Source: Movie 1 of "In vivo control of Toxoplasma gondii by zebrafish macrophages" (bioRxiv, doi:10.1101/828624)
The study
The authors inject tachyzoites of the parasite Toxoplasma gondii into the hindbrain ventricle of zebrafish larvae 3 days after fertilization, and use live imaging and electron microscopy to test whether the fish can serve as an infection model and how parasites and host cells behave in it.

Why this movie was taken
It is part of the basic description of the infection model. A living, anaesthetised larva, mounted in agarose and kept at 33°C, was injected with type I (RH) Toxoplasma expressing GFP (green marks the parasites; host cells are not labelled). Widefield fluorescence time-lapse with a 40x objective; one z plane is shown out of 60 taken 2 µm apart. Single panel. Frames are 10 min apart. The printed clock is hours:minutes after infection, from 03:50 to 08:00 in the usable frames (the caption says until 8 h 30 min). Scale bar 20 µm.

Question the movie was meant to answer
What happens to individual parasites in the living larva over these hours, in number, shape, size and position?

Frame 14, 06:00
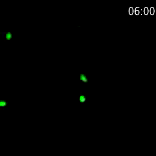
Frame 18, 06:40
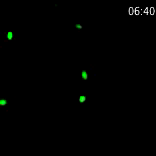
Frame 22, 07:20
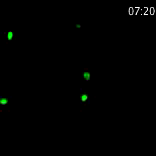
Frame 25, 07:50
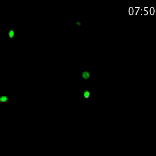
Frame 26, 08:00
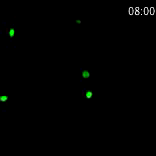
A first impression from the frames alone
The parasite changes abruptly from compact oval to dim, broad, two-part body, without visible gradual widening first. In the frames it is still a single narrow oval at 07:00, is broader and notched at 07:10, and is round, dimmer and divided inside by 07:20-07:30. It then stays that way to 08:00. From established knowledge, in endodyogeny the mother usually broadens while daughters grow inside her, and emergence follows. Here almost all the broadening fits into about 20 minutes and comes with a loss of signal. Inference: this is either the emergence of two daughters whose growth was hidden by the viewing angle (seen edge-on until 07:00), or a sudden loss of the shape-holding cortex in a stressed or attacked parasite. The missing gradual phase makes the division reading in the notes less secure, and the 40-minute plateau afterwards makes simple lysis less secure too.

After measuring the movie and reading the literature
Parasite opens quickly into a two-part body
One green Toxoplasma parasite in a living fish turns within roughly 15 to 55 minutes from a narrow oval into a round, dimmer, two-part body, most likely because two daughter parasites open out, and this is the very example of replication that the authors mark in their own supplementary figure.

A Toxoplasma tachyzoite multiplies by building two daughters inside itself, which then emerge and take over the mother's surface. The upper parasite of the close pair in Movie 1 probably shows the end of this process. What could not be tested should be said first: without the z-stack, a daughter marker or a viability marker, the cause is inferred, from one parasite (1 of 4 bright ones, in 1 movie).

What is seen. The body is a narrow oval whose width does not rise beyond noise for three hours. At 07:10 one end is notched; from 07:20 a faint line divides it, and it stays round until the last frame at 08:20, where the line is weakest. The widening survives seven threshold and clipping settings (x1.22-1.39), while two neighbours stay at 0.96-1.05. The line is absent in all 21 earlier frames and in 11 unclipped frames of a neighbour. The detector finds a known many-parasite vacuole but not a smaller example, so it can miss pairs.

How fast. About half of the widening falls between 07:00 and 07:20; the fitted time is 33 min, with 15-55 min allowed. The first reader's 20 minutes is possible, not established. The dimming, about 20% in sum and a third in peak, is uncertain: the earlier peak is clipped and a faint neighbour dims too.

What it means (inference). Emergence of two daughters is the best reading, about 75%. A simulated face-on pair with conserved GFP matches peak, aspect and long axis, but widens more, has a deeper line and loses less signal than the real one. A missing gradual phase counts little against division, because daughters grow inside for about three hours and emerge near the end. A pair turning from edge-on to face-on looks the same in simulation (13%). Swelling of a stressed parasite is less likely (9%): a hollow swollen body also gives a line, but is dimmer and wider than measured, and no further fading follows. Defocus or tilt is unlikely (3%): real focus loss in this movie shrank the half-maximum area, here it grew.

Is it new? No. Supplementary Figure 1B prints these three frames with an arrowhead on this parasite, and the text calls it replication in vivo. EM in the same tissue shows joined and separated pairs. The published version says the same. Only the tempo of one event is unreported in the passages read, and known timing would predict it.

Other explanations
1) Pair already formed, seen edge-on until 07:00, then turning face-on: about 13%. For: simulated edge-on pair cannot be told from a single (minor x1.02, dip 0); the body's in-plane angle swung repeatedly before. Against: width stayed narrow for 19 frames of changing angle, and the turn must then stop. Not excluded; it is still a divided parasite.
2) Swelling or cortex loss in a stressed or attacked parasite: about 9%. For: a swollen body of equal GFP gives sum x0.83-0.84 and half-maximum area x1.6-1.8, a hollow one gives a dip of 0.21-0.30, close to the measured sum. Against: their peaks (121-149) are lower than 171 and widening (x1.7-1.9) larger than measured; notch first, line persists, no further fading for an hour. Attack is untested because host cells are unlabelled. In the published version a phagocytosed parasite loses GFP. IFN-gamma-driven vacuole rupture rounds parasites, but RH is largely resistant.
3) Tilt or defocus of a single: about 3%. For: 4 µm defocus gives widening (x1.4) and half-maximum area (x1.35-1.5) close to measured; an equal-volume sphere matches the widening (x1.3). Against: the first keeps only x0.32-0.36 of the sum and a peak of 71-74, the second a clipped peak and long axis x0.65; neither, nor an end-on single, gives a dip. The in-movie focus control goes the other way.

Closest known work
PMC7390642 (opened, passages): published version of the same study; same Fig. S1B and Movie 1 cited as replication. Nearest. What it leaves: only tempo, for one event. 
PMC4134349 (opened, passages): live imaging of a tagged inner membrane complex in RH; elongation about 3 h, emergence about 180-210 min after initiation. Same process with a scaffold marker, in culture; no whole-cell width in the passages read. 
PMC11377541 (opened, passages): maternal cytoskeleton disassembles, daughters emerge and gain plasma membrane; molecular, in culture. 
PMC12345243 (opened, passages): final C/G1 interval given as under 1%; consistent with a brief last step, not a shape measurement. 
PMC2629126 (opened, passages): parasites round up before vacuole rupture in IFN-gamma-treated mouse cells; a death rival, ME49, with RH largely resistant.

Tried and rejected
Repeated frames: none. Threshold or clipping as the cause of widening: rejected, 7 settings agree. Focus: a real in-movie focus dimming gives a smaller half-maximum area and no dip. Lower-left parasite as a second case (width rise at frames 11-14, dips 0.07-0.11 before): rejected, it is entering from the image edge. My earlier argument that clipped neighbours lack a dip was unfair and is replaced by unclipped frames. My earlier claim that 'abrupt' is overstated is softened: the interval 15-55 min includes 20 min. Movie 3 as a death control for shape: earlier, crowded, projected. Two simulation runs stopped on scripting errors before a check. Eight literature searches (titles and abstracts only) gave no in vivo width time course.

